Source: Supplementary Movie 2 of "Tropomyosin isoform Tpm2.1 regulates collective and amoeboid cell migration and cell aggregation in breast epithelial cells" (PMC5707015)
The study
The authors use siRNA or shRNA to lower Tpm2.1, an actin filament-binding protein, in MCF10A cells, a non-transformed human breast epithelial line, and test how the cells migrate, adhere and aggregate.

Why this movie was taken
It belongs to the single-cell migration assay, which compares control and Tpm2.1-silenced cells. Detached cells were put on a fibronectin-coated plate in complete medium for 2 hours, unattached cells were washed off, and the remaining cells were filmed. The movie has two parts, (A) control and (B) Tpm2.1-silenced. From the file order this is probably the control, but no label in the frames confirms it. It is a single panel of DIC (transmitted light), with no fluorescent marker. The methods give one image every 2 min; the printed clock runs from 0 to 6 h. Scale bar 20 µm.

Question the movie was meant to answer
How do single cells on fibronectin change shape, spread and move over 6 hours, as a basis for comparing the two conditions?

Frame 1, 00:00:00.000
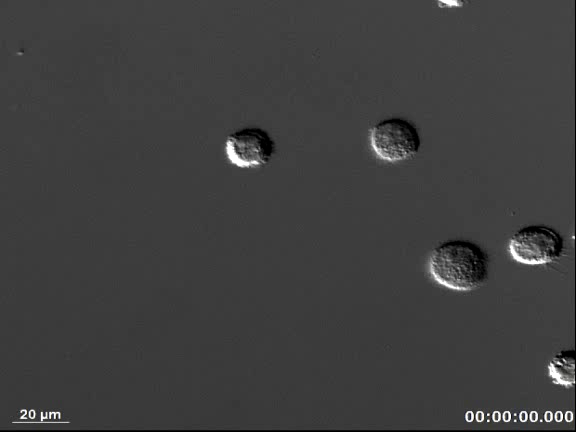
These are single MCF10A breast epithelial cells on fibronectin, cut off from the neighbours they would normally hold through cadherin junctions, so each must build its shape and traction alone. In adherent cells generally, integrins bind fibronectin and cluster, Rac and Arp2/3-driven actin pushes out a thin lamellipodium, and myosin II pulling on actin bundles matures the adhesions and draws up the rear. Tropomyosins coat the actin filaments and influence which myosins and severing proteins can act on them; Tpm2.1 is associated with contractile stress fibres and focal adhesions. The experiment asks how losing it changes spreading and migration; this panel is probably the control.

At clock zero the cells have attached firmly enough to survive washing, yet have barely spread. Those fully in view are compact, about 16 to 20 µm across, and their steep DIC relief indicates thick, domed bodies in which cortical tension probably still outweighs protrusion. None shows a broad lamella or a clear front and rear. The cell nearest the side of the field is the exception: it is slightly oval and anchors fine threads to the substrate on one side, either early filopodia or retraction fibres, which one frame cannot distinguish.

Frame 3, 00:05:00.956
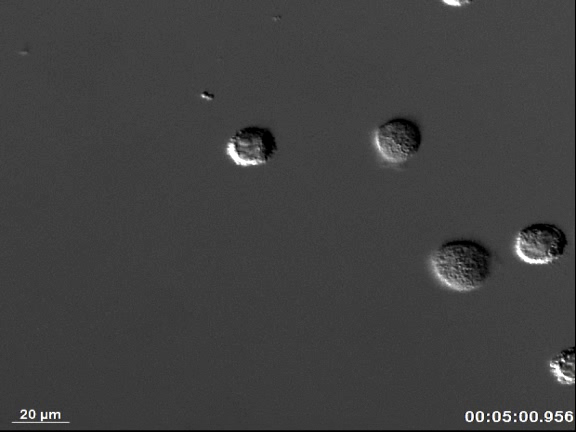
The cells are still at the stage of testing the fibronectin rather than migrating: in five minutes none has polarised. Their small shared displacement is stage drift, so it says nothing about traction.

Change is confined to the cell margins. The upper cell nearer the side of the field has put out a faint, thin skirt on one flank, probably a first lamellipodium in which branched actin pushes the membrane out over fibronectin while the cell body stays domed. The largest cell also has a softer, slightly wider border, which could be early thin spreading, but the focal plane is shifting and could give the same look.

The oval cell's threads fade step by step and are nearly gone. A speck that keeps still on the substrate dims over the same images, so the fading is probably mostly defocus and not a sign that the threads have detached or been reeled in. They may be filopodia or retraction fibres; nothing here separates the two.

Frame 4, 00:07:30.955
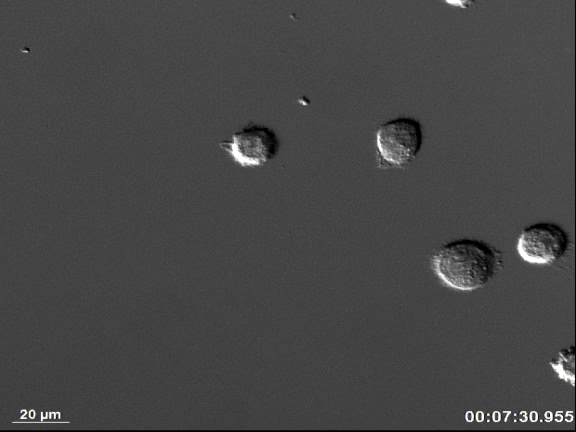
The cells are gripping the fibronectin through thin extensions at their base while their bodies remain domed, so adhesion is ahead of spreading. The focal plane now lies closer to the substrate, and the oval cell's threads are visible on the same outer side as at the start, so they had stayed attached. The largest cell likewise shows a fringe of short spikes, longest on the side facing the oval cell, probably filopodia or retraction fibres, some of which may have been there unseen.

The leftmost cell now has a pointed, roughly 4 µm protrusion on its outer flank, the best candidate for new outgrowth, although refocusing could have helped reveal it and one image cannot show whether it will last. The upper cell's skirt has persisted and resolves into a small, textured lamella, which supports real protrusion, probably driven by Arp2/3-branched actin and held by young integrin adhesions. These local extensions have not moved any cell body, so none is yet migrating.

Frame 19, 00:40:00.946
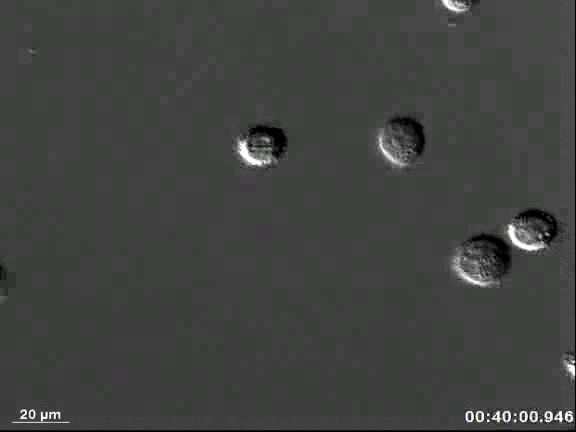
The two neighbouring cells are now moving while still rounded, so early motility here does not wait for full spreading. After allowing for drift, the oval cell's body has advanced about 8 µm and the largest cell's about 4 µm; the largest heads for its neighbour while the oval cell closes in more obliquely, until their margins almost meet. Neither builds a broad lamella, so traction probably comes from small basal adhesions, with myosin II contraction carrying the body forward. The fringes persist for part of the interval on the outer flanks, now the rears of both cells, which favours retraction fibres for the oval cell's threads. The mutual approach could reflect thin extensions linking the pair, soluble cues or chance; no junction is resolved.

The other two cells have withdrawn their outgrowths. The leftmost cell's spike is already gone in the next image, at 00:10, so it lasted only minutes. The upper cell's skirt shrinks to a pointed end and then rounds up, probably because its adhesions failed to mature against cortical tension. My earlier lamella was therefore a transient probe, not the start of sustained spreading.

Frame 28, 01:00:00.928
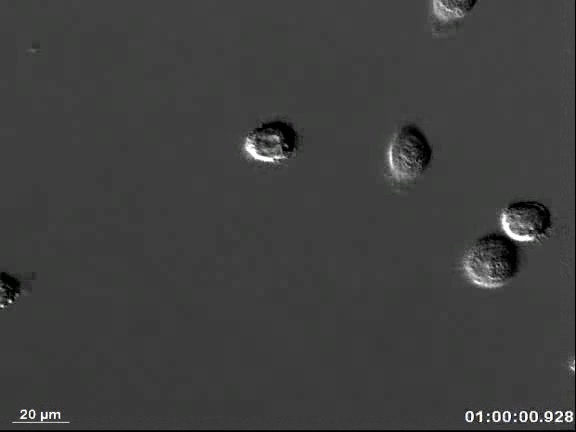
The upper cell is the first to polarise clearly, pairing protrusion with movement of its body. From about 45 min it extends a faint, thin veil on the side facing the pair; the veil weakens, then reappears near 58 min. Meanwhile the round body becomes a spindle of about 15 by 20 µm and shifts 4-5 µm in that direction. Arp2/3-driven actin is probably renewing the front while some adhesions now last long enough for myosin II to pull the body along, unlike the skirt that collapsed earlier. The partly visible cells at the field's edges also extend thin veils, so probing is widespread.

The pair has come into apparent contact, and the oval cell has pivoted around its neighbour by about 20°, still trailing threads from its outer rear. This supports retraction fibres. Both margins stay convex, so any cadherin adhesion has not visibly widened the contact. The leftmost cell elongates only slightly.

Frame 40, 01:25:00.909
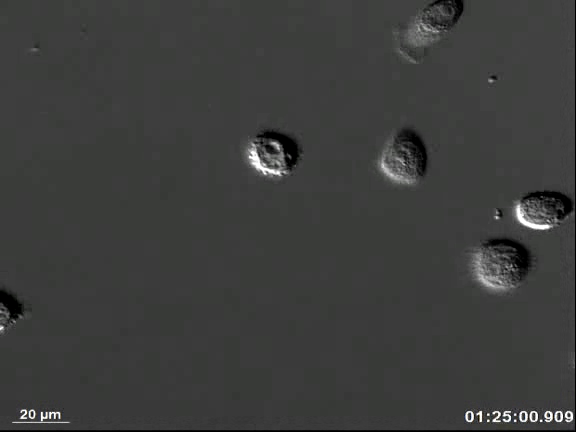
The cell entering from the field's edge now makes the broadest front so far: its probing veil has become a wide, thin lamella, advancing roughly 15 µm while its thick body follows. The sheet changes outline repeatedly, so Arp2/3-driven protrusion is probably being renewed from image to image; some adhesions must last long enough to carry traction, but nothing yet shows that the front is stable.

The pair meanwhile separates. A narrow gap opens between about 01:10 and 01:12 and reaches some 4-5 µm by 01:25, so any cadherin adhesion was too weak or too brief to hold against traction. The oval cell retreats about 6 µm and, near the end, elongates toward its former rear, where its threads become indistinct. This reversal means that side was not a fixed rear; retraction fibres may have guided the return. The largest cell also shifts, with spikes on its trailing side.

The upper cell's veil swings to another flank, then its body widens there into a teardrop, gaining only about 3 µm. The leftmost cell moves 4-5 µm without visible lamella.

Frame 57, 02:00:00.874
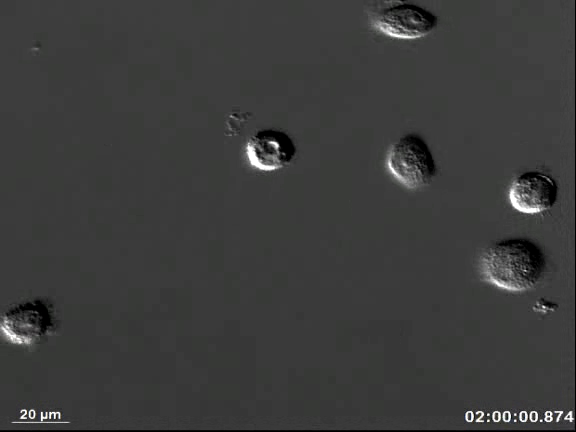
The cells can make traction, but they keep changing where they protrude. The upper-edge cell's broad lamella swings to an adjacent flank by about 01:32 and is withdrawn by about 01:40. New veils follow from about 01:45, first on its lower margin and then at the end that leads, and its spindle-shaped body finishes roughly 10 µm from its start. Rac-driven protrusion has probably shifted site while myosin II drew in the old front.

The oval cell retracts its elongated end, rounds to about 16 µm and moves some 7 µm, widening the pair's gap to about 9 µm. The largest cell moves 4 µm and broadens slightly while trailing spikes, consistent with retraction fibres. In contrast, the cell entering opposite advances about 10 µm with short spikes at its front, probably filopodia, and no broad lamella.

The upper cell mainly reorients. The leftmost cell barely moves and its margin smooths, suggesting that cortical tension is winning there.

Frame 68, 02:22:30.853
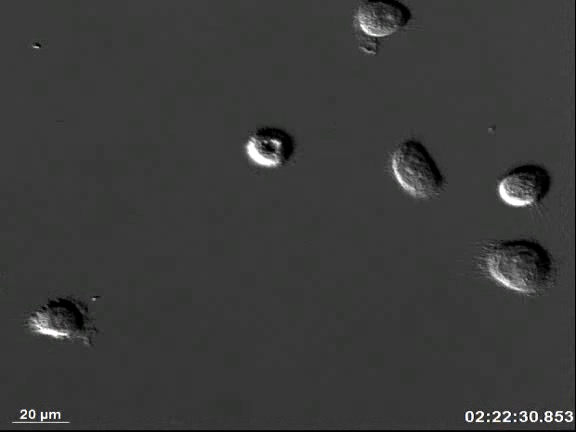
The cell that entered at the lower edge of the group now shows a protrude-then-pull cycle. Its front produces ragged folds, then a rounded lobe at 02:12 that is gone by the next image, either a ruffle or a bleb. While its body rounds up, it extends a fan of thin processes, longest at 02:17. The body then follows about 6 µm in five minutes, half its 12 µm total. Probably new integrin adhesions under the fan give myosin II a hold to pull against. Spikes still lead, supporting filopodia rather than retraction fibres at this front.

The upper-edge cell moves about 8 µm behind a renewed, folding veil, on almost the same course as in the previous interval. It then loses the veil and sends a small protrusion from another flank, so its protrusions change site more readily than its body changes course.

The upper cell elongates to about 20 µm but moves only 3-4 µm. The oval cell moves a similar distance away from the largest cell, trailing threads; the largest keeps a dense fringe while barely advancing. The leftmost cell stays round and nearly stationary.

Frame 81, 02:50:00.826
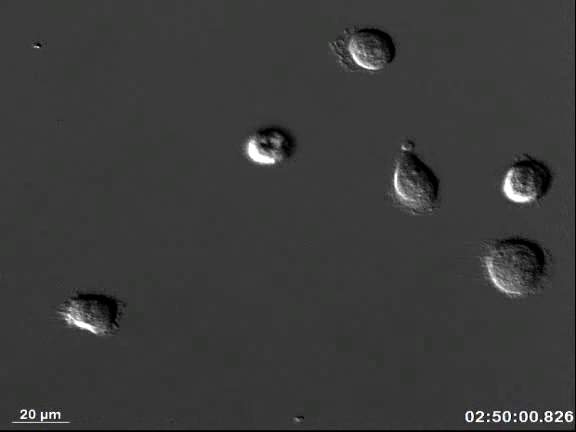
The two mobile cells travel similar distances in different ways. The lower-edge cell first withdraws its front fan and rounds up without net progress until about 02:30, then covers roughly 12 µm in 20 minutes as spiky processes reform around its front. This second stall-then-advance bout supports cyclic adhesion and myosin II pulling. Threads at its rear now look like retraction fibres.

The upper-edge cell swings its folded veil between flanks, yet its body advances steadily about 11 µm, its course now bending into the field. Protrusion again wanders more than traction does, perhaps because older adhesions outlast each veil.

The upper cell shows a thin rippled front, moves 4-5 µm and tapers into a teardrop. The knob at its pointed rear is probably a drifting particle that reached it, although a tail bleb is possible.

The oval cell briefly protrudes on its outer flank, then rounds up. The largest cell also rounds and keeps its fringe, while the leftmost remains stationary; all three make little net progress.

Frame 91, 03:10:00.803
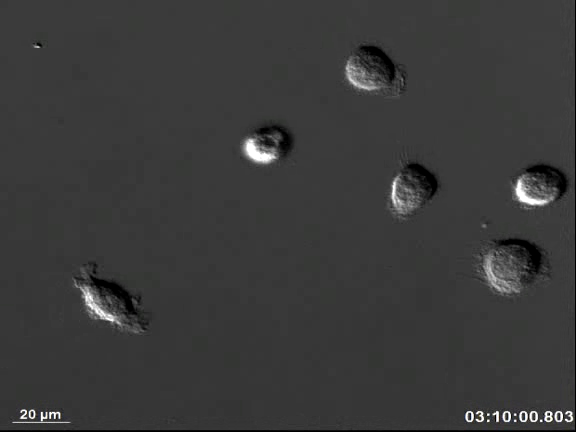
The cells that travel are now resetting their polarity, each in a different way. The lower-edge cell first flattens into an elongated form and broadens, then from about 03:05 stretches into a spindle some 30 µm long, with ruffled processes at both ends. Two competing fronts, each probably gripping fibronectin, are pulling the body taut between them, although it still gains about 7 µm.

The upper-edge cell swings its veil from one flank around its leading side to the opposite flank, losing it briefly near 03:00. Its body advances about 7 µm, mostly after the veil faces into the field, so here protrusion and traction coincide.

The upper cell draws in its pointed tail by 03:00, leaving fine threads, probably retraction fibres, as myosin II contraction shortens the rear; its body gains only about 2 µm. The knob is already gone in the next image, at 02:52, which fits a loosely attached particle but does not exclude a bleb.

The oval cell folds out an outer protrusion, follows it about 5 µm, then loses it. The largest and leftmost cells barely move.

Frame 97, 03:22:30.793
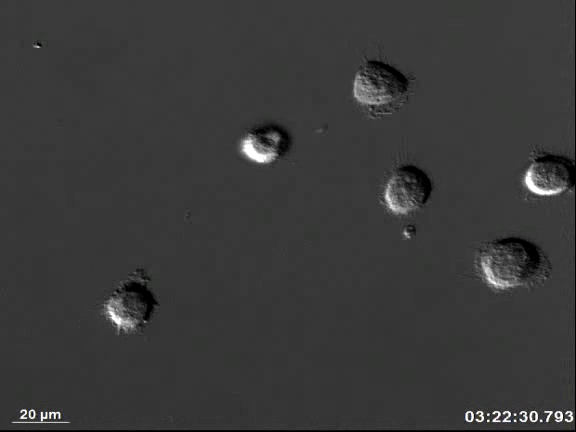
The lower-edge cell resolves its tug-of-war when one end lets go. At 03:12 it is still stretched, one end thinned to a tail and the other fanned out. By 03:15 the tail has gone and the body has snapped into a round form near the fan, making most of its roughly 8 µm advance in that step. The tail's adhesions probably failed under myosin II tension. The cell then pauses, spiky all round, and by 03:20 ruffles on a flank away from the old axis, so the winning front was not kept.

The upper-edge cell now couples protrusion and traction well: from about 03:15 its veil stays facing into the field, the body follows some 7 µm, and fine threads, probably retraction fibres, appear behind it.

The oval cell moves about 5 µm outward while a ruffled protrusion rises and shrinks on one flank. The upper cell rounds up despite a brief ripple at its front. The largest and leftmost cells hold position.

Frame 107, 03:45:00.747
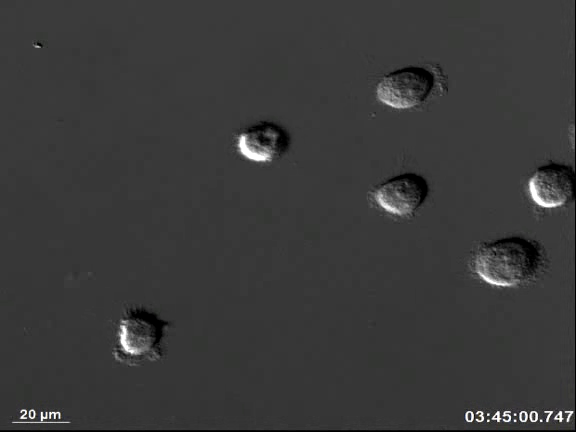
The two mobile cells again change front, but in both the body keeps moving steadily while protrusions come and go. The lower-edge cell withdraws the flank ruffle by about 03:30 and travels roughly 10 µm the opposite way, so that ruffle was a probe. It passes through a short, oblique spindle near 03:37, rounds up, then spreads a lobed skirt at its leading side while spikes, probably retraction fibres, remain behind. There is no abrupt tail release this time, so adhesion turnover was probably more gradual.

The upper-edge cell swings its veil off the inward flank by 03:27, returns it there around 03:37 to 03:40, then leads with it at the end of its now oval body. It moves about 9 µm along this long axis, so the coupling to an inward-facing veil that I described was brief. More persistent basal adhesions and actomyosin polarity could keep traction steady.

The upper cell tapers away from the pair, with a small fringe at its tip, but gains only about 2 µm. The oval cell rounds up and shifts about 3 µm toward the largest cell, which, like the leftmost, stays put.

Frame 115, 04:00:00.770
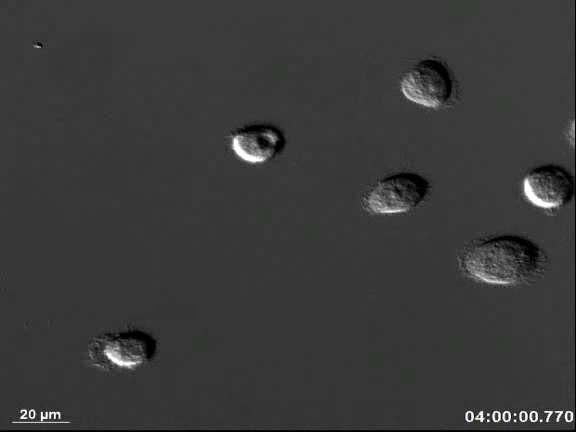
Two of the less mobile cells now begin to spread, so adhesion is starting to overcome cortical tension in them. The largest cell lengthens from about 23 to 27 µm toward the upper cell, led by spikes, while its opposite margin holds. The upper cell sends thin processes away from the pair near 03:50, then lengthens from about 19 to 23 µm along them. Both lose DIC relief while the oval and leftmost cells stay steep, which favours real flattening over defocus. With their rears still anchored, this is extension rather than migration.

The lower-edge cell first follows its lobed skirt about 5 µm; the skirt thins at 03:52 and is nearly gone by 03:55, when a small bud appears on one flank. The bud grows into a ruffled lamella by 03:57, and the body turns roughly 90° to follow, suggesting that Rac-driven actin assembly has shifted there.

The upper-edge cell moves about 7 µm toward its veil, keeping a narrower rim as its body shortens, probably through rear contraction. The leftmost cell briefly spikes near 03:52 to 03:55 but shifts only about 2 µm.

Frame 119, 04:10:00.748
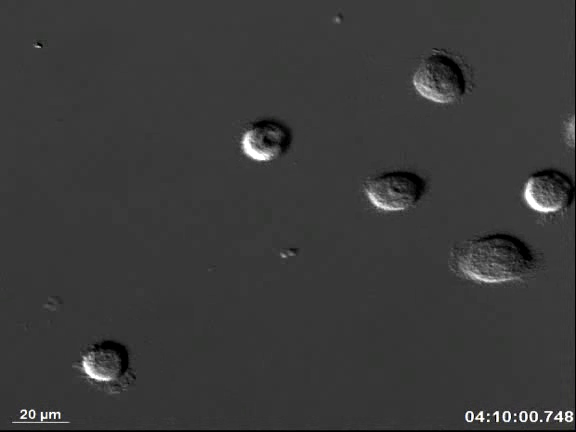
The lower-edge cell converts its new lamella into travel, then redirects its protrusion before that path is established. At 04:02 its rear narrows to a point behind a ruffled front. By 04:05 the point has been drawn in, and about 6 µm of the body's roughly 9 µm advance is done, consistent with myosin II contraction against adhesions under the lamella. Ruffling then moves round to an adjacent flank as the body rounds and slows, so Rac-driven actin assembly has probably shifted again.

The largest cell goes from extension to slow movement: its rear now follows its spiky front by about 3 µm toward the upper cell, with threads, probably retraction fibres, left behind. The upper cell loses much of its terminal fringe and shortens to about 21 µm, so its spreading is not yet stable.

The upper-edge cell advances some 5 µm behind a renewed veil. The oval cell briefly lengthens processes toward the largest cell near 04:07, without following. The leftmost cell rounds up and shifts only about 3 µm.

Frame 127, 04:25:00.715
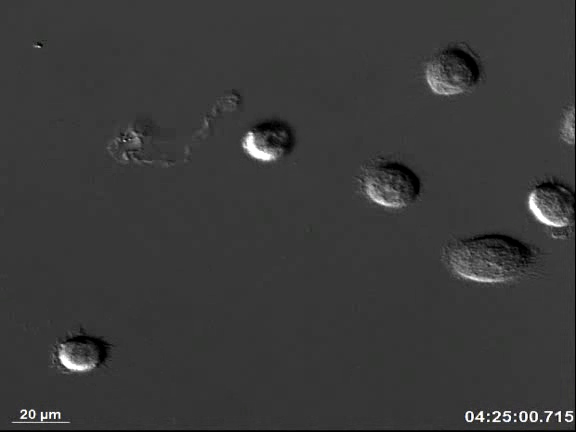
The lower-edge cell reverses its front and repeats its protrude-then-pull cycle. Its flank ruffle is lost by 04:15, so that was another probe. By 04:17 a ruffled lamella appears on the nearly opposite side, and the body then follows about 9 µm, probably by myosin II contraction against new adhesions there. By 04:25 the lamella has given way to short spikes all round.

The oval cell now does follow its processes, moving about 5 µm on that side, mostly by 04:17. Spikes then show at its rear, probably retraction fibres.

The largest cell continues spreading, from about 28 to 31 µm long with low relief and trailing threads, while the upper cell broadens behind a spiky end. Adhesion is probably gaining over cortical tension in both, with little net travel.

The upper-edge cell gains about 5 µm as its veil fades, returns and shrinks. The leftmost cell stays put; the stringy material beside it drifted in and is not its protrusion.

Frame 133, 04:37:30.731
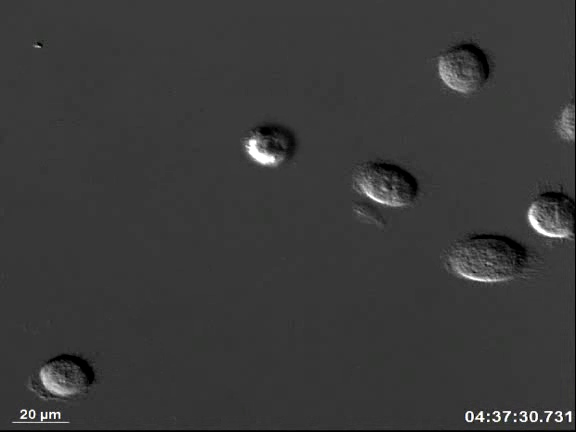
The lower-edge cell now keeps its protrusions on the same general side through a whole migration step instead of quickly dropping them. By 04:27 a ruffled lamella has replaced its spikes on one flank while the body barely moves. The body then follows about 10 µm at a fairly even pace of around 1 µm/min, as the lamella slides along the leading margin and threads, probably retraction fibres, trail behind. A thinner skirt still leads at the end, and the body is slightly wider, with softer relief. Adhesions under this side are probably lasting longer, so myosin II can keep pulling without a front elsewhere.

The largest cell draws in mainly its rear, shortening from about 31 to 28 µm while its threads remain. The upper cell becomes a narrower oval with a fringed tip; the sliver beside it drifted in and is not its protrusion.

The oval cell follows its small ruffle about 3 µm toward the largest cell, trailing clear spikes, then loses the ruffle. The upper-edge cell gains about 4 µm as its veil shifts and fades and its outline rounds. The leftmost cell remains nearly stationary.

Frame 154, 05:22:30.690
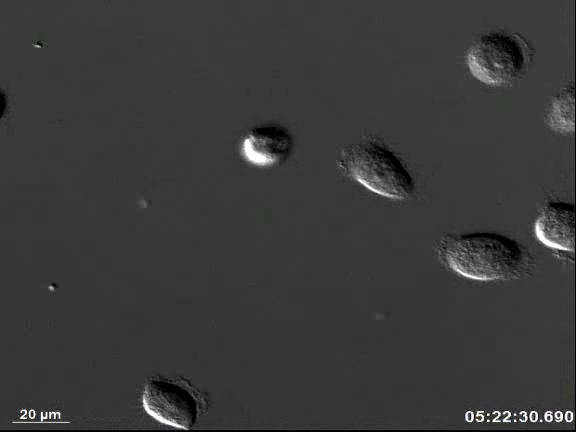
The lower-edge cell now makes its longest persistent run, but only after its front has swung to a new side, so the protrusion it was following did not last. The skirt first slides round the cell's margin, and by 04:45 a ruffled lamella leads on another flank, turning the path by more than a right angle. The body then follows at about 1 µm/min, ending roughly 38 µm from its start and passing partly out of view. Spikes on the side it came from at 04:52 are probably retraction fibres. At the end it is lens-shaped with a folded lamella on one flank. Rac-driven protrusion probably stayed coupled to myosin II traction, with adhesions released gradually.

The upper cell turns by about 20°, lengthens to nearly 30 µm and gains 5-6 µm behind a broad, fringed front away from the pair, its rear now tapered. Its spreading has thus become polarised.

The upper-edge cell travels about 12 µm, with veils recurring mainly on its leading side. The oval cell shifts about 5 µm, drawing out a pointed tail that is mostly gone by 05:22, probably through rear contraction. The largest cell refreshes its fringe but barely moves; the leftmost remains round, with little sign of spreading.

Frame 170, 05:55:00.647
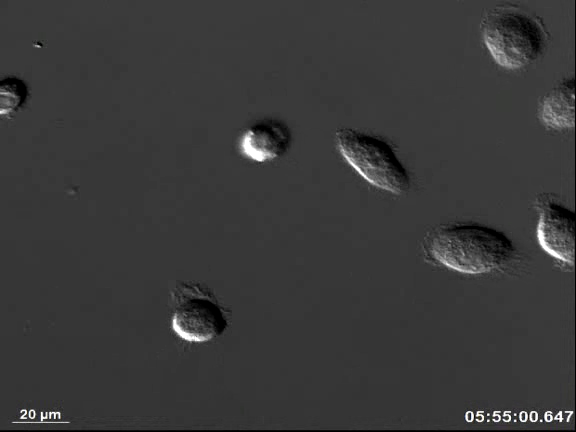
The lower-edge cell turns through roughly a right angle and sustains traction on the new path, so its long run did not lock in a polarity. Its flank lamella swings round to face into the field by 05:27, and the body follows about 30 µm at close to 1 µm/min. The lamella has mostly gone at 05:45, then reforms with a brief extra protrusion on one flank, yet the body keeps moving while fine threads, probably retraction fibres, trail behind. Basal adhesions and rear contraction probably outlast each burst of Rac-driven ruffling.

The two flatter cells creep. The largest gains 5-6 µm toward its fringed end, about half of it after 05:45, with threads at the rear. The upper cell loses its broad front and narrows to a spindle of about 33 µm: its leading end advances about 6 µm and its rear end follows by only about 3 µm, so much of its effort goes into stretching. The upper-edge cell moves some 9 µm and broadens, with softer relief, as its veil becomes a wide skirt.

The oval cell raises a folded protrusion without following. The leftmost remains domed after about eight hours on fibronectin, so spreading is strongly heterogeneous.

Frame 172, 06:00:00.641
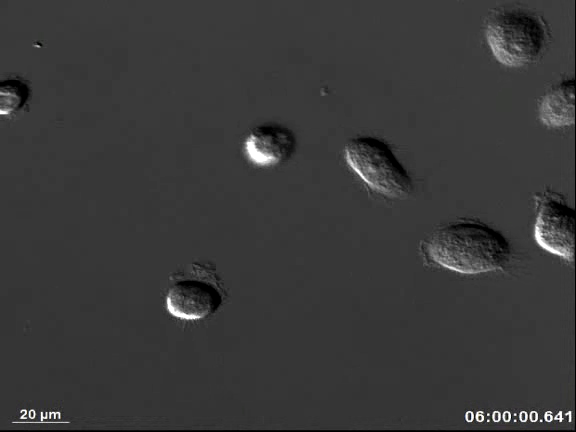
At the end of the recording, the lower-edge cell is still converting protrusion into travel, with no sign of slowing. Its folded lamella first spreads as an arc along the leading side, then turns ragged, while the body gains about 7 µm in five minutes. The body also shortens along its path into a transverse oval of about 19 by 14 µm, with spikes behind, probably retraction fibres; myosin II is probably compressing it against adhesions under the lamella.

The upper cell gradually draws in the pointed end facing the leftmost cell by about 5 µm, shortening from about 33 to 30 µm and becoming blunter. Contraction probably overcame adhesions there, while the other end held. The oval cell now begins to follow its folded protrusion, by about 2 µm. The largest cell slows to about 1 µm, the upper-edge cell's skirt narrows slightly, and the leftmost stays domed.

In this panel, spreading and speed are therefore not tightly linked: the fastest cell remains compact, while the flatter ones move less.

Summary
Isolated MCF10A cells migrate when thin protrusions grip fibronectin and contraction moves the body; Rac–Arp2/3 actin and myosin II probably drive these two steps, but neither was labelled. At 00:00 the cells were attached but domed. By 00:40 two neighbours moved while still rounded; they touched near 01:00 and had separated by about 01:12. Between about 02:00 and 03:45, the lower isolated cell and the upper-edge cell repeatedly extended, lost and repositioned their fronts while their bodies advanced. The lower cell stretched between two fronts at 03:10, then snapped round by 03:15 as one end released. From about 03:45 the largest cell and the upper cell flattened, reaching roughly 31 µm by 04:25 and 33 µm by 05:55, and each crept about 15 µm in just over two hours. The lower cell made its longest runs after 04:37, about 38 µm and then 30 µm at close to 1 µm/min, with a turn of roughly a right angle between them. The leftmost cell stayed domed throughout.

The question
The movie answers the descriptive question partly. Cells change from domes (00:00) to teardrops (01:25), spindles or two-fronted shapes (03:10) and flatter ovals (04:25, 06:00), but spreading is slow, reversible and uneven. Elsewhere, untreated MCF10A cells on fibronectin-coated glass spread within about 2 h before polarising, and about a quarter move less than one cell diameter in 10 h (PMC4072770), so the stationary cell is not unusual but the poor spreading is. Two cells travel far, while the others creep, reorient, lengthen or stay put. The lower cell holds direction poorly: from 03:10 to 06:00 it covered roughly 125–140 µm by summed steps, yet ended only about 30 µm from its start. The upper-edge cell, covering about 62 µm and ending 54 µm away, held its course much better. The sample is small, cells cross the field's edges, and early drift limits precision. One panel cannot show the effect of Tpm2.1 loss. In the companion recording several cells spread into broad sheets and join in groups by 06:00, which fits this one being the control, but neither carries a label and cell crowding differs.

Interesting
1. The fastest cell stayed compact, while flatter cells moved less. Strong adhesion may favour spreading over rear release; in fish keratocytes, speed is highest at intermediate adhesion, and strongly adherent cells are large and slow (PMC3086868). The observation is firm but rests on few cells; the cause is a guess. Tracking many cells on graded fibronectin, with paxillin and myosin II reporters, would test it.

2. Protrusions swung between flanks while bodies often kept moving (01:25–02:22, 03:22–03:45, 05:22–05:55). Traction polarity may outlast each Rac burst, perhaps through older adhesions. I am fairly sure of the uncoupling, unsure of the mechanism. Traction-force microscopy with a Rac biosensor, or local Rac photoactivation, could separate protrusion from traction.

3. Two cells touched near 01:00 and parted about ten minutes later without visible widening of the contact. Adhesion may have been too immature to hold, or contact may have repelled them; they might only have been very close. Confidence is low from one encounter. Labelled E-cadherin, filmed over many collisions with and without calcium or E-cadherin blocking, would help.

